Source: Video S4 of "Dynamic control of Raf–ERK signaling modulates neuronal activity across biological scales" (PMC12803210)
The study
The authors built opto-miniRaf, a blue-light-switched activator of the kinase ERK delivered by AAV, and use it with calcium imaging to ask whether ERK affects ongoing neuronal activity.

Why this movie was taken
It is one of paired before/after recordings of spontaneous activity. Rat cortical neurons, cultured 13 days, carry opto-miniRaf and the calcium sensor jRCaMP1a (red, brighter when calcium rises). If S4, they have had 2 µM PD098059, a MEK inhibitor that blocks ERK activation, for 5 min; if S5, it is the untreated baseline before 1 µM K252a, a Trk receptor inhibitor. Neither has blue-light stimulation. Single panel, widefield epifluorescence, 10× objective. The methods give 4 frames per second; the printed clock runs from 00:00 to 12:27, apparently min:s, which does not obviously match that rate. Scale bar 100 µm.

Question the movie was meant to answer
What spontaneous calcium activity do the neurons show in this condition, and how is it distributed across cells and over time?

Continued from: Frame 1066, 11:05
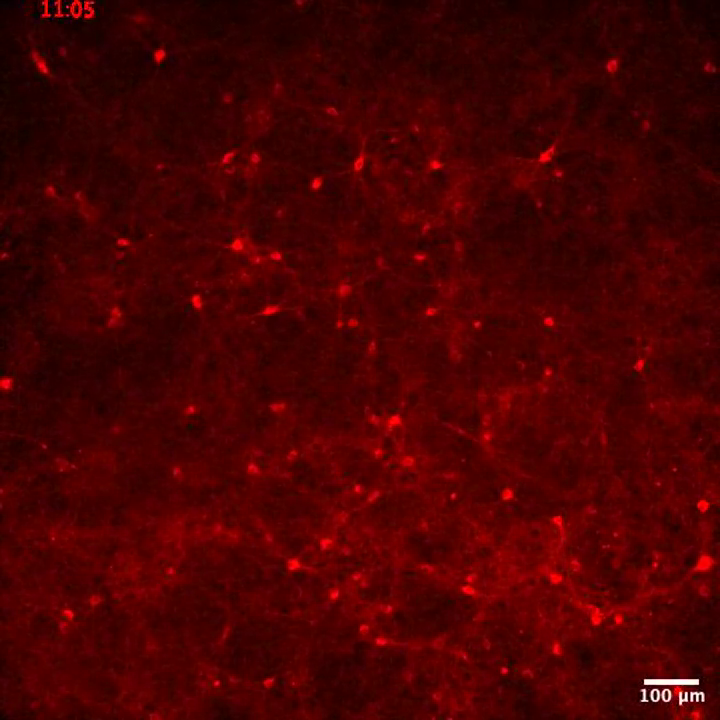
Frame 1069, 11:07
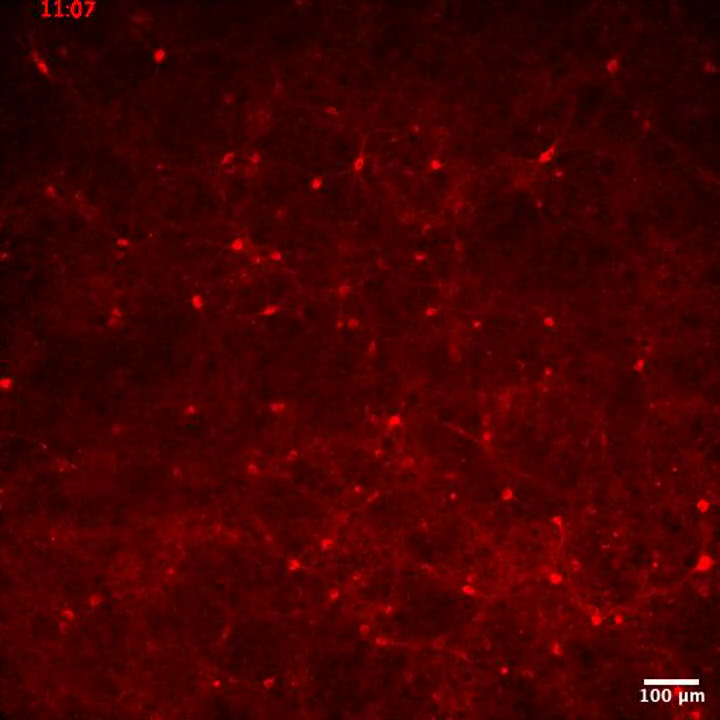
The neurons recruited at 11:05 are now relaxing together. jRCaMP1a falls in the round soma below the large mid-culture neuron, in smaller somata around it, in the soma farther toward the upper culture and in the small one left of centre. All are already dimmer at 11:06, and most are lower still at 11:07. Their firing has probably stopped, letting pumps and exchangers outpace calcium entry.

The spindle-shaped upper-culture soma and the small lower-culture soma beside its brighter neighbour stay almost steady, as does the soma of the lower-culture neuron with the curved process. This selective decline supports a real calcium event and makes refocusing a less likely main cause. The overlap of this group with cells active at 00:25, and the similar fall over one to two seconds, strengthen the idea of a connected subset that is recruited repeatedly by synaptic input.

The whole field also drops by several percent, a little below its usual level. Calcium clearing from axons and dendrites explains part of this, but the undershoot points to a dip in excitation as well. No new group joins during these two seconds.

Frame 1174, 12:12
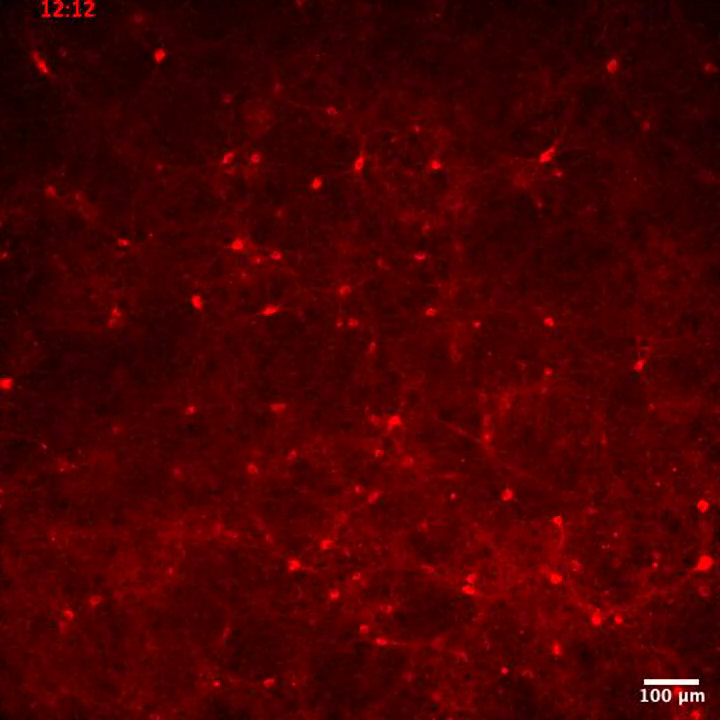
The network does not settle at once. At 11:08, only a second after the decline, about fourteen somata rise again, including the soma below the large mid-culture neuron and its distant upper-culture partner, and then fade by 11:10. This short aftershock suggests that excitation was still circulating among the group after the first wave.

Activity is then weaker and more scattered. Only about ten to thirteen regions rise together at 11:22, 11:51, 11:56 and 12:01, close to the number that chance overlap could give. The central neuron fires separately at 11:17, 11:33–11:37 and 11:47. At 12:08 the upper-culture soma and the oval soma below the large neuron brighten for a second, and at 12:12 both rise again with about a dozen others.

This last event begins sharply between 12:11 and 12:12. The small lower-culture soma beside its brighter neighbour doubles its contrast, and a small soma next to the large neuron and the oval one rise together with it, so shared synaptic drive is more likely than separate firing. It remains a partial recruitment, concentrated in the lower culture, and the mesh brightens by about 4 percent, of which most could be excitation light.

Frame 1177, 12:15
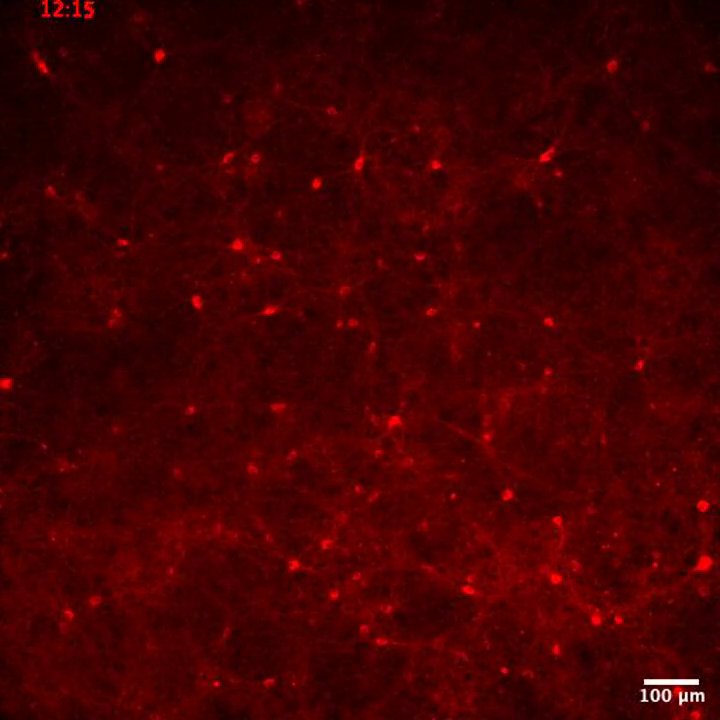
The connected subset is relaxing from the joint calcium rise that began just before 12:12. By 12:13 and again by 12:15, jRCaMP1a falls in the oval soma and smaller somata below the large mid-culture neuron, in the soma farther toward the upper culture, and in the small lower-culture soma beside its brighter neighbour, which loses all of its gain. Their spiking has probably stopped or slowed, so pumps and exchangers are clearing calcium faster than it enters.

The spindle-shaped upper-culture soma and the central neuron stay level meanwhile, so focus drift or dimmer excitation alone is unlikely. The neurite mesh also dims, through calcium clearance in processes or slightly weaker excitation. The lower-culture neuron with the curved process is again slower to recover in its soma, as it was after 00:25, perhaps because calcium clears more slowly there or some firing continues.

Overlap with the cells that faded at 00:26 and 11:07 strengthens the idea of recurring synaptic recruitment of the same subset, here without a network-wide burst.

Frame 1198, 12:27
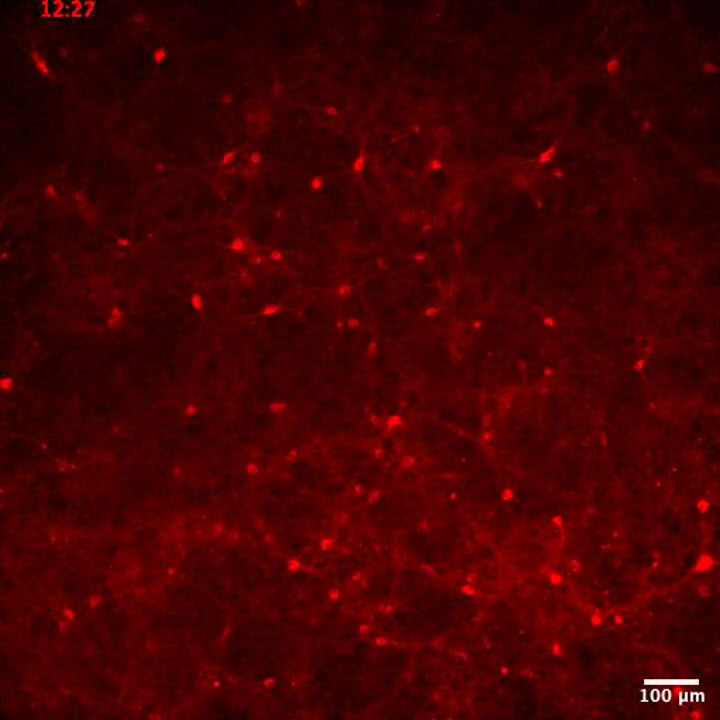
The network ends the recording still active in small, repeated recruitments rather than at rest. At 12:17 and 12:20 about ten to fourteen somata and neurite patches brighten again, and weaker joint rises follow at 12:22 and 12:27. The oval soma and the round soma below the large mid-culture neuron, the distant upper-culture soma and the small one left of centre return in several of these, each time falling back within a second or so. Repeated weak synaptic drive to the same subset would do this. The whole field flickers by a few percent at the same moments, so excitation or focus may add to the changes, but the members' contrast rises by a quarter or more. The central neuron also brightens at 12:17 and 12:21.

Across the recording, shared events recur throughout. The strongest, at 01:27, 02:12 and 02:32, spread across the culture with patchy brightening of the neurite mesh, and at least a dozen broad events fade within a few seconds. Many involve overlapping cells, probably because recurrent excitation reaches a connected subset. Most somata stay near rest at any one time. The somata persist throughout, so widespread damage is unlikely. This untreated baseline cannot by itself show whether ERK signalling influences the pattern.

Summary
These rat cortical neurons form a synaptically connected culture. Spikes admit calcium through voltage-gated channels and NMDA receptors, jRCaMP1a brightens as it binds, and pumps and exchangers then return calcium toward rest. The network fires in brief shared events throughout the recording. A partial recruitment of about a dozen cells at 00:25 is followed by a broader event at 00:42 and a culture-wide burst at 01:27, with patchy brightening of the neurite mesh. Events at 02:12, 02:32, 02:58 and 03:25 come 20 to 27 seconds apart. Smaller ones follow at 04:25–05:05 and 06:41, then broader ones at 07:28, 08:05, 08:10, 09:52 and 10:32, and a close series at 10:58–11:08. Weak recruitments recur from 12:12 to the end. Broad events involve about 20 to 40 of some 250 measured somata and neurite patches and fall by more than half in about a second. Recurrent excitation probably drives them, as in other cortical cultures [PMC6742722]. One central neuron brightens about every 15 seconds, mostly apart from the group. The haze dims by about 14 percent, probably through bleaching, while somata keep their positions and shapes.

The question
The movie shows frequent spontaneous activity that is unevenly distributed across cells and time. Around fourteen broad events occur in 12.5 minutes, at intervals of about 4 seconds to over 2 minutes, with smaller recruitments between them. About half of the measured regions join none of the broad events, while some thirty join six or more, about ten times as many as chance would give. The clearest evidence is at 01:27 and 02:12–02:58, where somata and mesh brighten in patches while many unsaturated cells stay level. Small field-wide flickers of brightness make the weakest events uncertain, and the brightest somata are clipped in the display, so their activity is unknown. The same cells appear in the recording after K252a, so this is very probably the untreated baseline. By the same count, that recording shows a similar number of broad events. In the sister culture they fall from about 53 to 18 counted moments after the MEK inhibitor. One field per condition, without a vehicle control, cannot settle whether ERK shapes the activity.

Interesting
1. A subset around and below the large mid-culture neuron, with partners left of centre and along the lower edge, is recruited again and again. It could be a strongly connected ensemble. Confidence is fairly high that membership recurs beyond what each cell's own activity predicts, but lower that direct connections explain it. Blocking AMPA and NMDA receptors, or stimulating single members, would test this.

2. The central neuron has nearly fifty separate rises, and none reaches threshold in any of the fourteen broadest events. It may be an inhibitory cell, a neuron suppressed during bursts, or an intrinsically active cell with weak inputs. The separate firing is clear; avoidance of bursts is not, because chance alone could give that result. Interneuron staining and patch recording during bursts would separate these.

3. The lower-culture neuron's curved process brightened at 00:25 and fell within about a second while its soma stayed raised for several. Faster clearance from a thin dendrite could explain this, as could briefer entry there through back-propagating spikes or NMDA receptors. Confidence is low to moderate, because later changes in the process are small. Faster, higher-magnification imaging with a calcium-insensitive reference dye would test it, and blocking NMDA receptors or sodium channels would help distinguish the routes.

